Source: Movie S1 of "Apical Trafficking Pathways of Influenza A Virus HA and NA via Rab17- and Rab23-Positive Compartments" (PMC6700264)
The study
The authors use Rab GTPases, which mark different membrane compartments, to ask how the viral proteins hemagglutinin (HA) and neuraminidase (NA) travel from the trans-Golgi network to the plasma membrane in MDCK (dog kidney epithelial) cells.

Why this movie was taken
It is the live-cell part, without drug treatment; proteins are expressed from plasmids. Six labelled panels, each two-colour, with NA-mStrawberry in red. Green is HA-EGFP in parental cells (top left), or stably expressed AcGFP-Rab11 (top middle), Rab15 (top right), Rab17 (bottom left) or Rab23 (bottom middle; bottom right, labelled apical, is the upper section of the cell). Yellow or orange means overlap of red and green. Spinning-disk confocal, 12 h after transfection, one frame per second, 100 frames, clock printed from 0 to 99 sec. No scale bar in the frames.

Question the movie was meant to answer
In each panel, do red and green signals overlap, do they move, and if so do they move together?

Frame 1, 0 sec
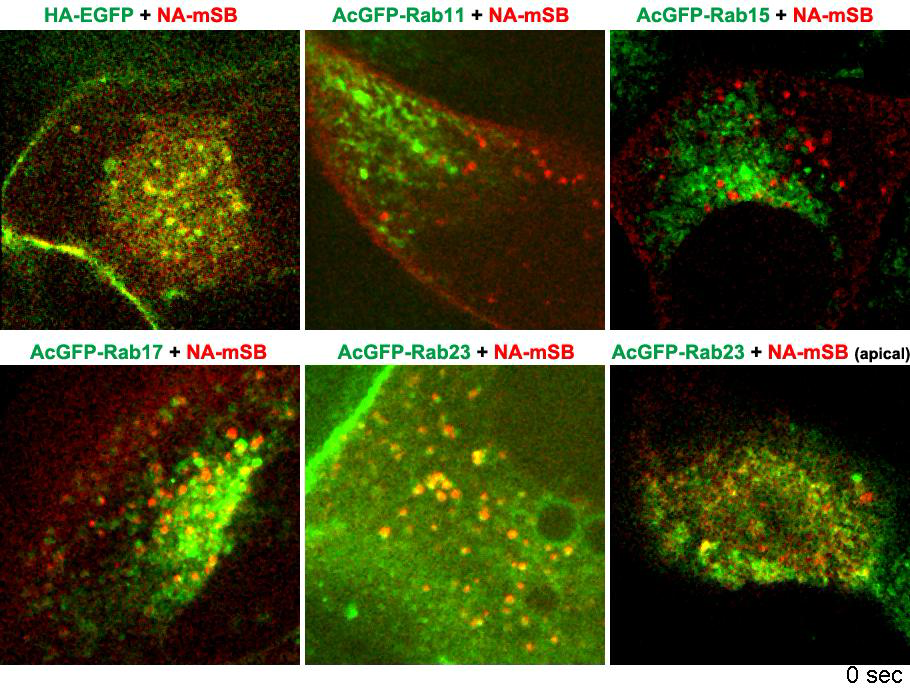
Influenza HA and NA are membrane glycoproteins that, as known from other work, are made in the ER, processed in the Golgi and sorted at the trans-Golgi network into carriers bound for the apical surface, where virus buds. Rab GTPases in their GTP-bound form sit on particular membranes and recruit motors and tethers, so a Rab that stays on a moving NA carrier is a candidate for its route. No virus is present here; NA travels with plasmid-expressed HA or with one tagged Rab.

At 12 h NA already fills many punctate compartments. HA and NA share many puncta in a central cluster, and both reach a stretch of cell border, so some cargo has probably arrived at the surface. Rab11 marks clustered, elongated membranes, probably recycling endosomes, while most NA puncta lie apart, some in a row leading away. Rab15 caps the nucleus, with NA puncta among and beyond its membranes but mostly distinct. Rab17 coincides with many NA puncta in and around its dense cluster, though some carry mainly one marker. Rab23 lines the cell border, fills the cytoplasm and coincides with most NA puncta; nearer the apical surface the two intermingle finely.

Crowded membranes can overlap by chance within one optical section, so joint movement is the stronger test, and a single frame cannot show it.

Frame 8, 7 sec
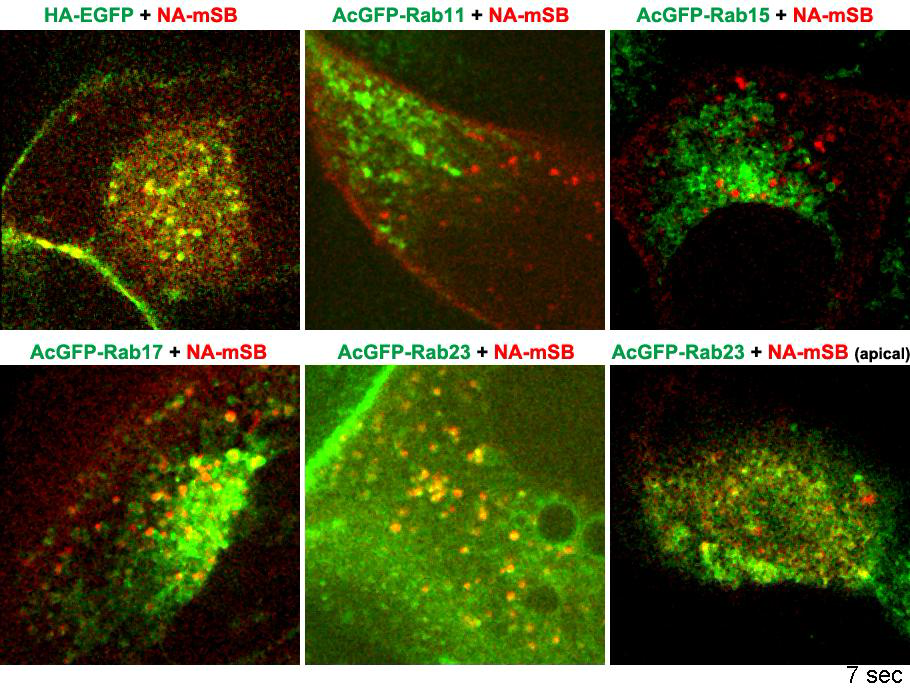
HA and NA travel on one carrier from the start. A small punctum with both, lying between the central cluster and the cell border, wavers for 3 seconds and then steps outward at 4 to 5 seconds. It covers nearly half its distance to the border before pausing, with HA and NA superimposed before and after. Such a jump after a wait probably reflects brief motor engagement. Elsewhere compartments hold their places and most NA membranes jostle within their neighbourhoods.

In the Rab23 cell, NA puncta keep both markers as they rearrange; one at the edge of the central group appears to shift a short way while staying doubly labelled, a first hint that Rab23 rides on NA carriers.

In the Rab17 cell, a large NA punctum steps away from the dense cluster between about 2 and 5 seconds, then pauses still carrying Rab17, leaving a brighter Rab17 compartment behind. By 7 seconds an NA streak with little Rab17 appears nearby, either a tubule or a carrier moving fast enough to smear.

NA puncta beside Rab11 and Rab15 membranes shift without acquiring obvious Rab, which weakens the case for these two. The apical section shows no resolvable directed transport.

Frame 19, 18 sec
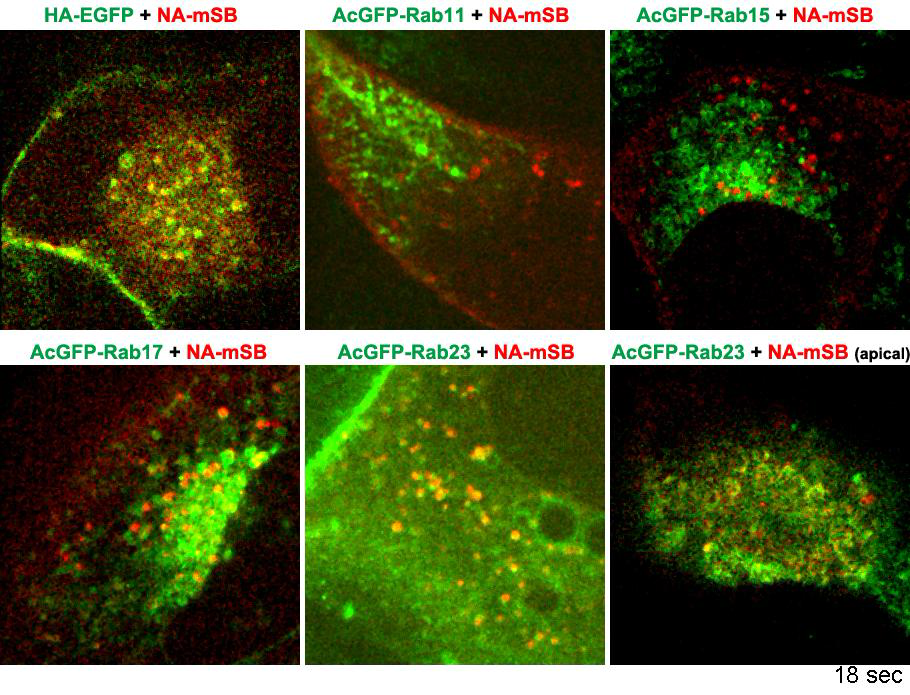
The HA/NA carrier reaches the cell border. It advances again from about 8 seconds and meets the border by 9, moves along it with NA leading HA, and from about 13 seconds a punctum with both, probably the same one, sits on the border. HA and NA therefore can arrive at the cell edge on one membrane, although a spot that stays compact there has docked or lingered rather than visibly fused.

In the Rab23 cell, the central NA puncta regroup yet most keep both markers, strengthening the case that Rab23 sits on NA membranes. A Rab23 spot without obvious NA, present at the start and then dim, brightens again by 11 seconds, so Rab23 is not confined to NA cargo; the flicker probably reflects movement through the optical section.

In the Rab17 cell, the large punctum drifts back slightly toward the cluster by about 13 seconds, then outward again, with clear Rab17 throughout. The NA streak has resolved into separate puncta by 9 seconds, which favours a moving or transient carrier over a stable tubule.

NA puncta come to lie against the tip of a Rab11 membrane but remain distinct, suggesting contact without a shared coat. NA also stays separate among Rab15 membranes.

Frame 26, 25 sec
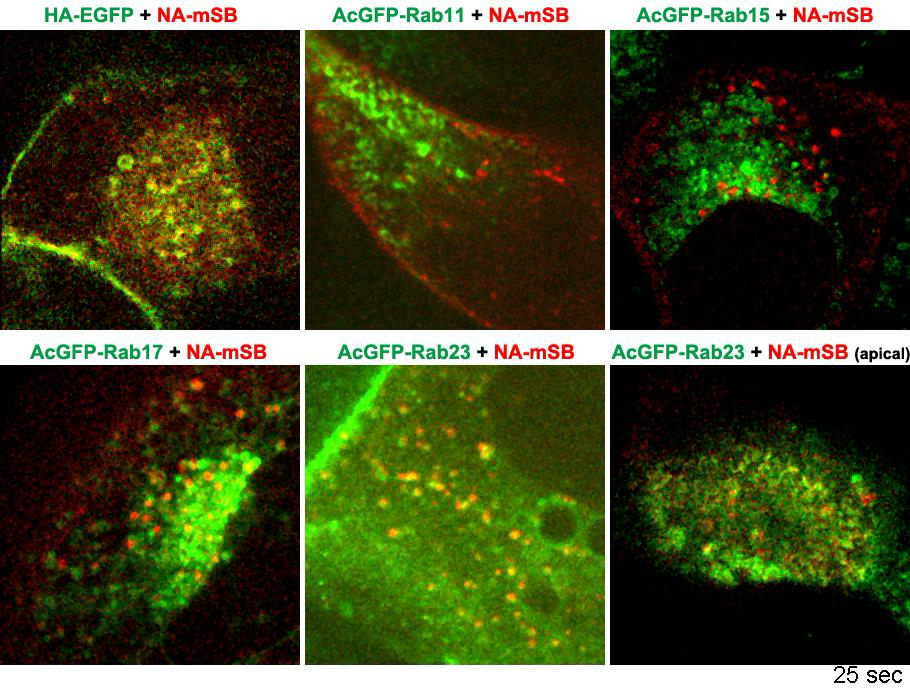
Carriers in two cells make clear stop-and-go steps. The HA/NA punctum on the cell border stays put until 22 seconds, jumps along the border at 23 with NA ahead of HA, and is compact again with both by 24. Transport along the edge suggests it remains a carrier under the membrane rather than cargo already merged into it.

In the Rab17 cell the large NA punctum steps outward at about 20 seconds, pauses, then moves further from the dense cluster by 25. During each fast step Rab17 trails NA along the path, and at each pause the two coincide again. Sequential channel exposure explains this better than loss of Rab17, so Rab17 very probably rides on this carrier.

Rab23 stays with most central NA puncta as they loosen into an irregular row. From about 22 seconds one doubly labelled punctum separates from its neighbour and moves away, a joint run rather than jostling. The Rab23-only spot fades, probably leaving the section.

NA puncta beside the Rab11 tip draw slightly apart from it without carrying visible Rab11, while those farther out close into a short streak. A bright NA punctum lies beyond the Rab15 membranes, also without obvious Rab15. The apical section is essentially unchanged.

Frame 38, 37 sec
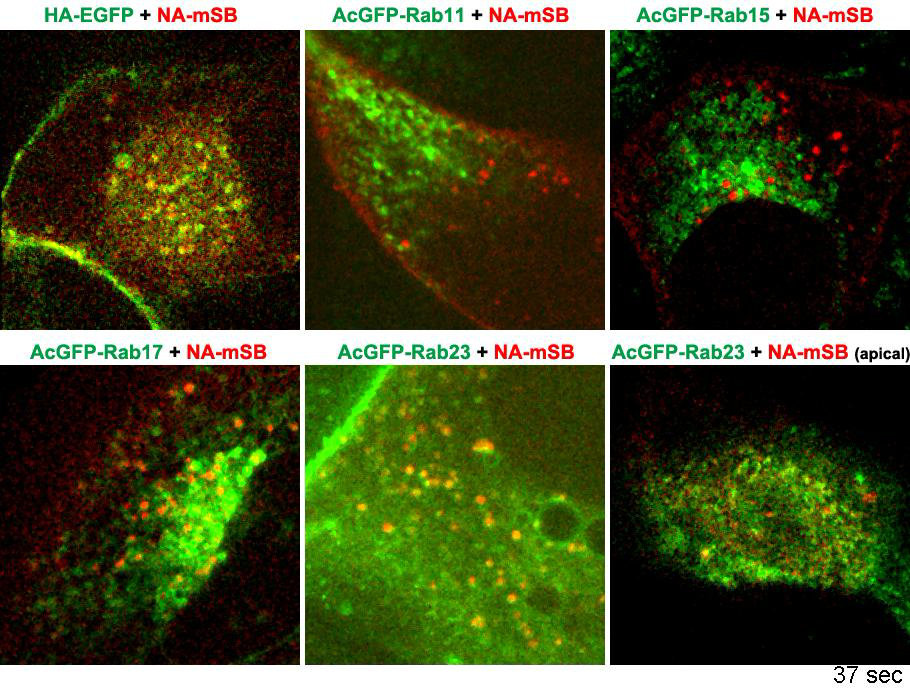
Rab23 and NA now make sustained joint runs. One doubly labelled punctum drifts steadily away from the central group, toward the cell border, over this whole interval, with Rab23 on it at every step; another, already separating from its neighbour, continues away until about 29 seconds. Movement together over such distances is harder to explain by chance overlap in a Rab23-filled cytoplasm. A brighter Rab23/NA membrane changes shape against a small Rab23-rimmed vacuole; the two stay adjacent without resolved fusion, which fits tethering or simple crowding.

The HA/NA punctum holds its place on the cell border until about 31 seconds, then fades and is gone by about 37. Fusion and departure from the section both fit, but HA and NA do not visibly rise along the border.

The outlying large NA punctum in the Rab17 cell moves a little further, then drifts slightly, keeping some Rab17. A round Rab17 compartment carrying some NA stands out from the upper end of the cluster at about 27 to 31 seconds, then is no longer distinct.

NA near Rab11 opens from a streak into separate puncta, so the streak was probably adjacent carriers. Bright puncta beyond the Rab15 membranes regroup without obvious Rab15. The apical section shows no traceable run.

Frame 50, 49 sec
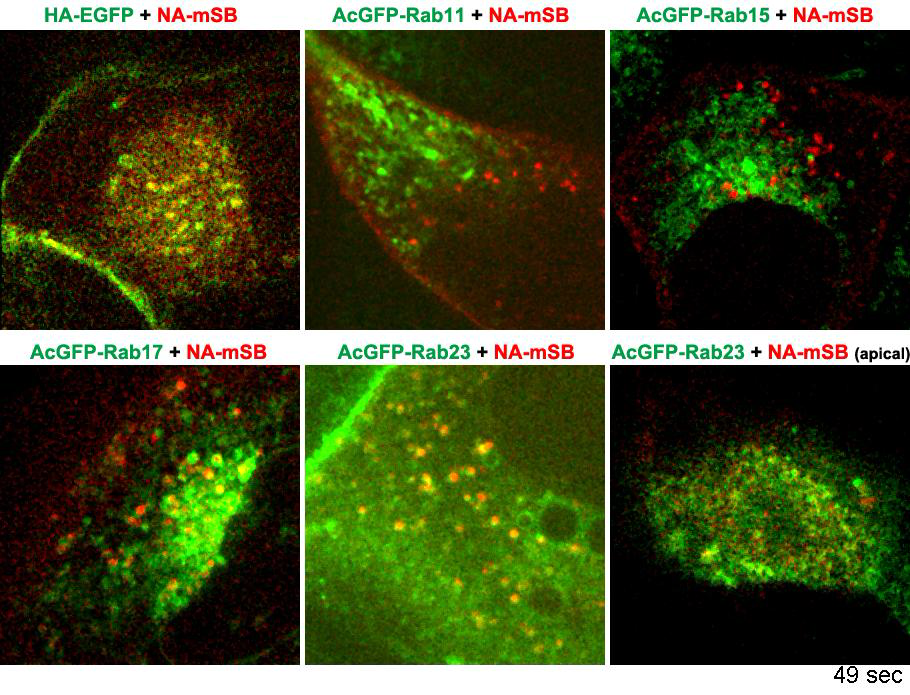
A second HA/NA carrier appears between the central cluster and the cell border. It is visible by 39 seconds, brightens by 41, stretches briefly toward the border at 42 but is back a second later, wavers, then shifts and elongates by 48 to 49 seconds. Its HA and NA ends separate during each stretch and superimpose at each pause, as expected if one membrane moves between channel exposures. This supports a common carrier, though its origin and destination are unseen.

In the Rab15 cell, bright outlying NA puncta draw together, form a streak by 47 seconds and end up closer to the Rab15 membranes. They gain no obvious Rab15, so this inward run argues for another transport machinery.

Several Rab17 compartments at the cluster's upper edge now resolve as rings around or beside NA, fitting larger endosome-like membranes; the outlying NA punctum only drifts. Rab23 remains on most NA puncta as they regroup, its outbound punctum stays doubly labelled, and the NA-bearing membrane still abuts its small vacuole without resolved fusion. NA near Rab11 reshuffles but stays mostly distinct, while the apical section shows no directed run.

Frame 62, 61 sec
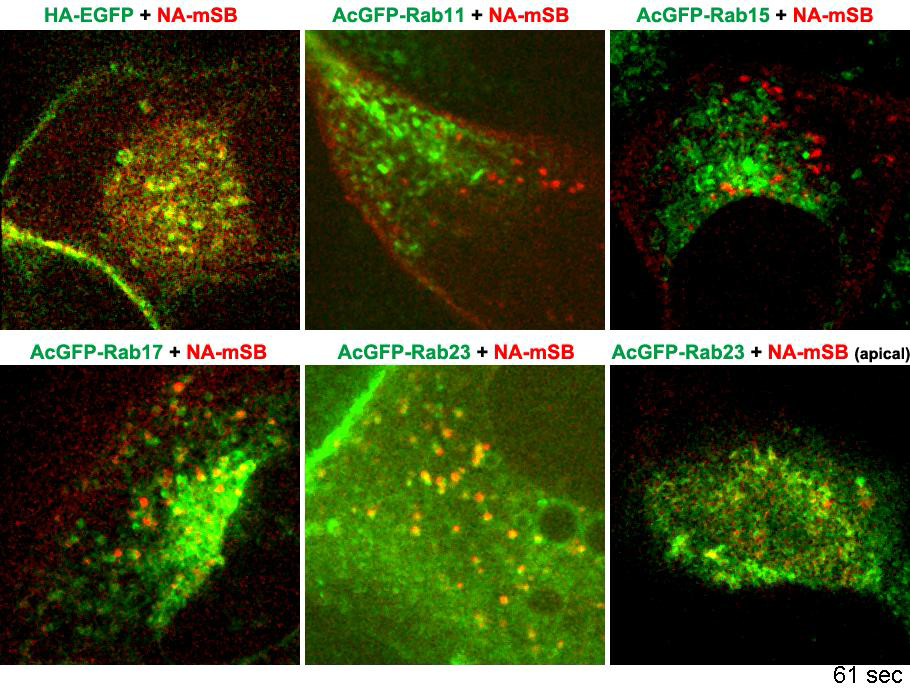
The HA/NA carrier makes a directed step, adding to the evidence that both proteins share a transport membrane. It moves between about 49 and 52 seconds, then creeps nearly as far again by about 58 and fades slightly, still carrying both markers. Its path runs roughly parallel to the cell border, across the gap beside the central cluster, so this is lateral transport and not delivery. A quick step followed by slow drift probably reflects brief motor engagement.

In the Rab23 cell, the NA-bearing membrane beside the small vacuole resolves into several doubly labelled puncta while the vacuole persists. It may have been a cluster of carriers, or it may have divided; neither suggests fusion with the vacuole.

NA puncta beside the Rab17 cluster briefly form a short row around 55 seconds, then gather into a pair with weak Rab17. A Rab17 ring persists at the cluster's upper edge before becoming indistinct. NA near Rab11 and Rab15 rearranges without obvious Rab, and the apical section shows no traceable run.

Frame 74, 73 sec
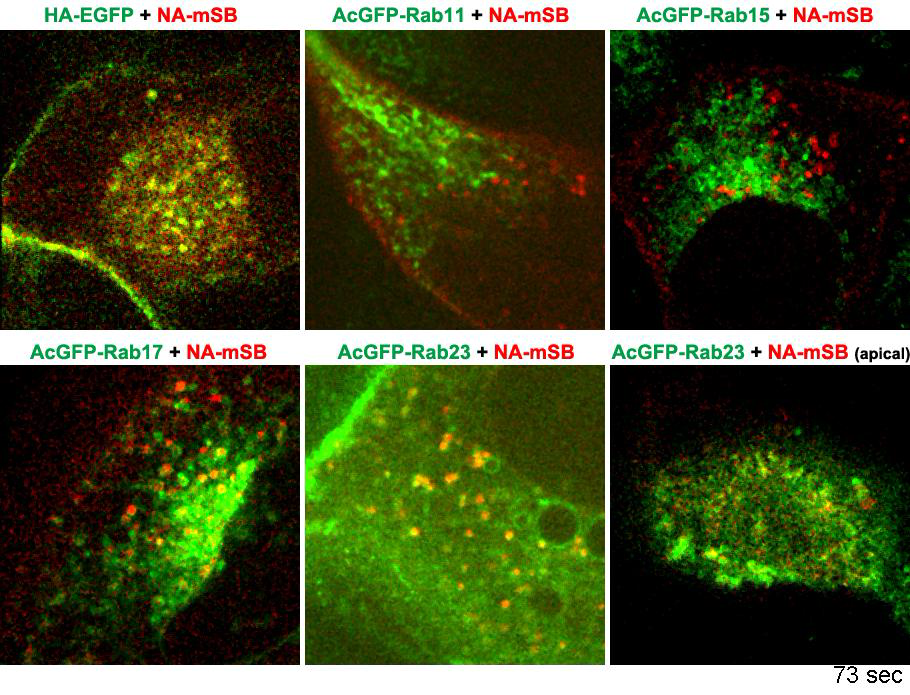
The HA/NA carrier near the cell border re-engages, travelling farther from the central cluster after a near-stall. It barely moves until about 65 seconds, then edges outward and stretches by 69 seconds. It steps again by 71 seconds and is compact by 73, with both proteins still aboard. Repeated shared steps strongly favour a common carrier with intermittent motor engagement; it still has not reached the border.

In the Rab17 cell, a smaller NA punctum above the dense cluster runs outward between about 65 and 69 seconds, pauses, then shifts sideways toward the outlying NA punctum. Rab17 lags behind NA during the run and comes back into register at the pause near 71 seconds, so its apparent loss in motion is probably channel offset and Rab17 still travels with it.

Rab23 remains on most NA puncta as they regroup, some still beside the persistent vacuole, and a small doubly labelled punctum runs away from the central group from about 67 seconds. Distal NA puncta in the Rab11 cell gather into a clump without obvious Rab11, and NA near Rab15 reshuffles still mostly separate. The apical section shows no traceable run.

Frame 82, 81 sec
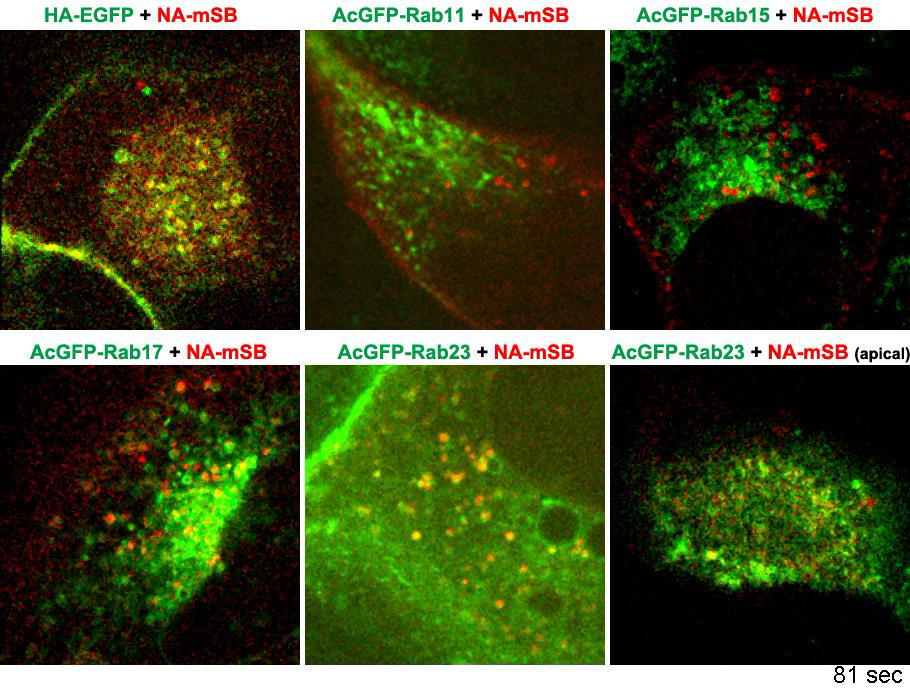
The HA/NA carrier near the cell border shows another pause-and-step cycle, further support for the two proteins sharing one transport membrane. It barely moves from 73 to about 80 seconds, then shifts outward by 81, its NA and HA signals splitting along the line of travel. Sequential channel exposure would explain the split better than sorting of the proteins, because they were superimposed while it paused. It still has not reached the border.

In the Rab17 cell, the smaller NA punctum above the cluster moves closer to the outlying one, until the two sit side by side by about 79 seconds, and Rab17 is again in register with the newcomer as it stops. On the cluster's flank, another NA punctum holds until about 77 seconds, then moves outward with only weak Rab17, so carriers differ in how much Rab17 they hold.

Rab23 stays on most NA puncta as they rearrange beside the persistent small vacuole. The distal NA clump in the Rab11 cell separates again, suggesting clustered carriers rather than one fused compartment. NA near Rab15 stays mostly separate, and the apical section shows no traceable run.

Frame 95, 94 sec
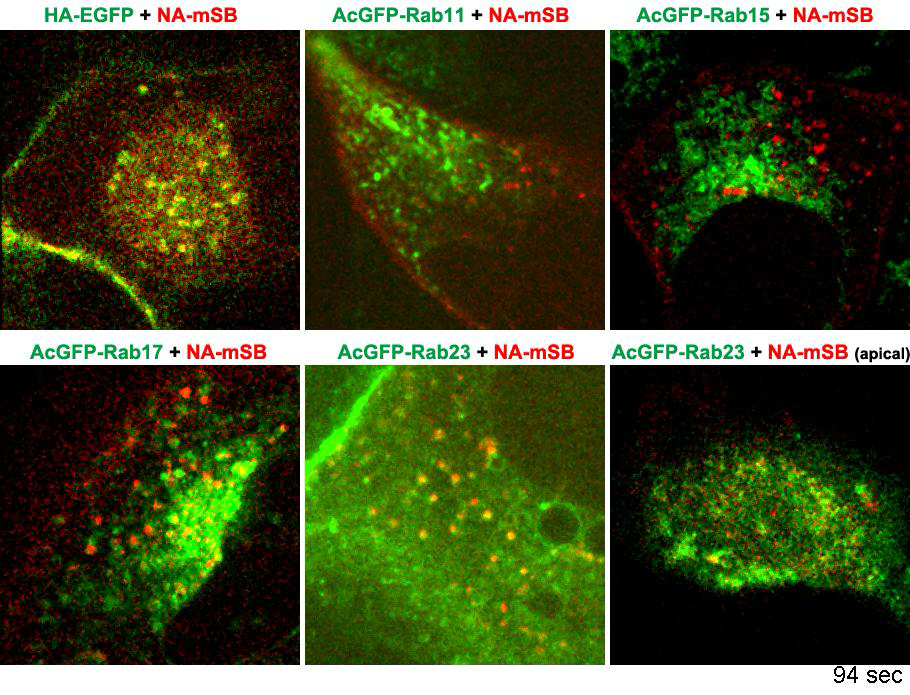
The HA/NA carrier reaches the cell border and then appears to turn back. It advances from 82 seconds and lies level with the border by 86, stays faint there until about 91, then brightens and moves back inward, sitting near its 81-second position by 94 with both proteins. NA leads HA on the way out and again as the return begins, as expected for one moving membrane. Opposing motors or a switch of track would explain the reversal, so reaching the edge did not commit the carrier to fusion. A second carrier entering the section cannot be excluded while the signal is faint.

In the Rab17 cell, the flank NA punctum runs outward until about 88 seconds, backs up slightly and stalls, still mostly NA. The two outlying puncta remain paired but separate.

Rab23 stays on most NA puncta as their central group disperses, a continuing case for a Rab on NA carriers. Several gather against the small vacuole without resolved fusion. Rab11 membranes now form clearer loops, and one NA punctum runs inward from about 83 seconds and comes to overlap a Rab11 membrane by 94, a contact or possible entry; other NA there and near Rab15 remains mostly distinct. The apical section shows no traceable run.

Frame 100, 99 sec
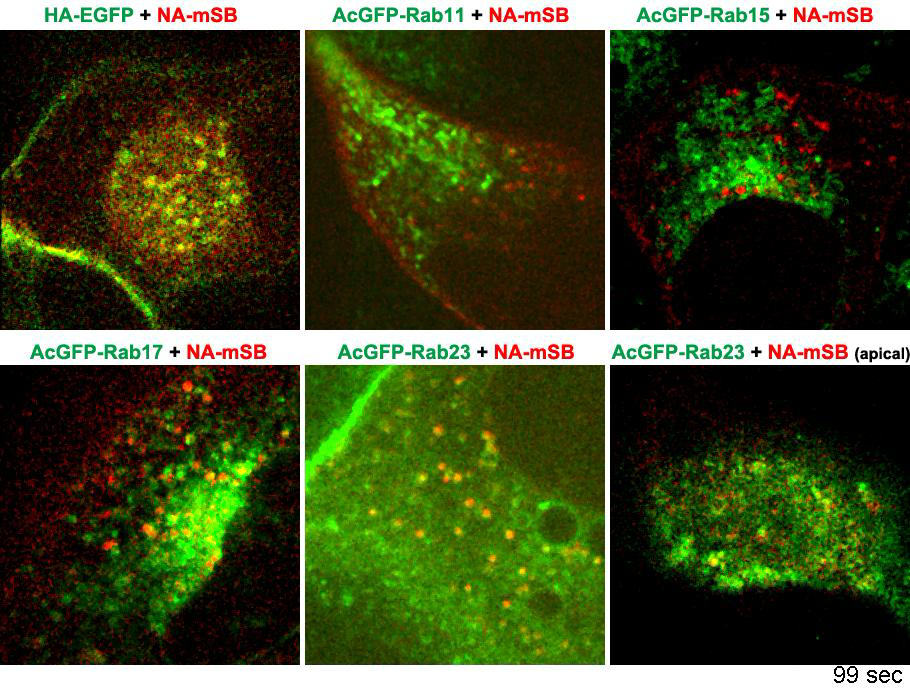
The system ends with carriers still in stop-and-go motion. The HA/NA carrier near the cell border stays almost in place through about 96 seconds with both proteins aboard, then is gone by 97. It probably left the optical section; fusion is possible, but it vanished short of the border with no visible gain of HA or NA there, so delivery remains unproven.

In the Rab17 cell, a mostly NA punctum on the flank edges back toward the cluster, while the outlying pair holds station, so these carriers are not committed to outward travel. An NA streak beside the Rab15-capped nucleus resolves into separate puncta, and others farther out stretch briefly, still without obvious Rab15. Rab11 loops become less distinct, and NA there stays mostly apart.

Rab23 remains on most NA puncta as some draw into a tight group. Across the movie, HA moves with NA. Rab23 is the most consistent Rab companion; Rab17 also rides on many NA puncta, more strongly on some than others, while Rab11 and Rab15 seldom do. The apical section shows overlap but no traceable run. Joint movement supports a shared membrane, not Rab function.

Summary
Influenza HA and NA are sorted, as known from other work, at the trans-Golgi network into carriers that motors move toward the apical surface. Rabs on those membranes help select motors and tethers. Over 99 seconds the large compartments held their places while NA carriers paused, stepped and regrouped around them. Two carriers with both HA and NA could be followed. The first stepped outward from 4 seconds and met the cell border by 9; probably the same one then sat on the border, moved along it at 23 and faded after 31. The second appeared by 39 seconds, moved parallel to the border near 50 and outward near 71 and 81, reached the border by 86, probably turned back by 94, and was gone by 97. Neither visibly fused. In the Rab17 cell, a large NA punctum left the dense cluster from about 2 seconds and moved again at 20 to 25; smaller ones ran at 65 to 69 and 77 to 88. Rab23 stayed on most NA puncta, including one that drifted steadily outward from 26 to 41 seconds. NA moved near Rab11 and Rab15 membranes, mostly without them.

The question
The movie answers largely yes for HA, Rab23 and Rab17. Signals move in five panels; the apical section shows persistent overlap but no trackable movement. HA and NA overlap and move together on both carriers (0 to 31 and 39 to 96 seconds). Rab23 and NA overlap and move together, by rearrangement and by joint runs (22 to 29, 26 to 41, 67 to 79 seconds). Rab17 also sits on many NA puncta outside its cluster. It rides on the large punctum and the 65-second runner, trailing NA during fast steps and realigning at pauses, as sequential exposure predicts; the 77-second runner carries little. Rab11 and Rab15 mostly fail both tests, although one NA punctum ran onto a Rab11 membrane by 94. Each condition shows one field, so frequency, delivery and Rab requirement remain unknown.

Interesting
First, Rab23 rims vacuoles whose rims show little NA. A large one persists throughout; a small one is there from the first seconds with Rab23/NA membranes beside it all along. Rab23 may therefore also serve an endosomal or autophagic membrane, since overexpressed Rab23 in another cell type colocalizes with early and late endosome and autophagy markers [PMC12014981], or overexpression may enlarge the vacuoles. The rims are clear, their identity unknown. Test with endogenous Rab23 staining, dextran uptake, LAMP1 and LC3.

Second, an HA-rich ring persists at the edge of the HA/NA cluster throughout, clearest at about 20 to 25 seconds, with nearly twice the HA-to-NA signal of the cluster. Some HA may enter a compartment NA largely avoids, such as an endosome. I am fairly sure of the enrichment, but the two tags differ. Test with swapped tags and endosomal markers.

Third, carriers reach the edge without committing to it: one HA/NA carrier moves along the border, the other probably turns back (86 to 94 seconds), and a Rab17-cell punctum also backs up. Opposing motors or a slow docking step could explain this; carrier identity is uncertain where signals fade. Test with fast volumetric tracking, a fusion reporter, a microtubule marker, and kinesin or dynein inhibition.

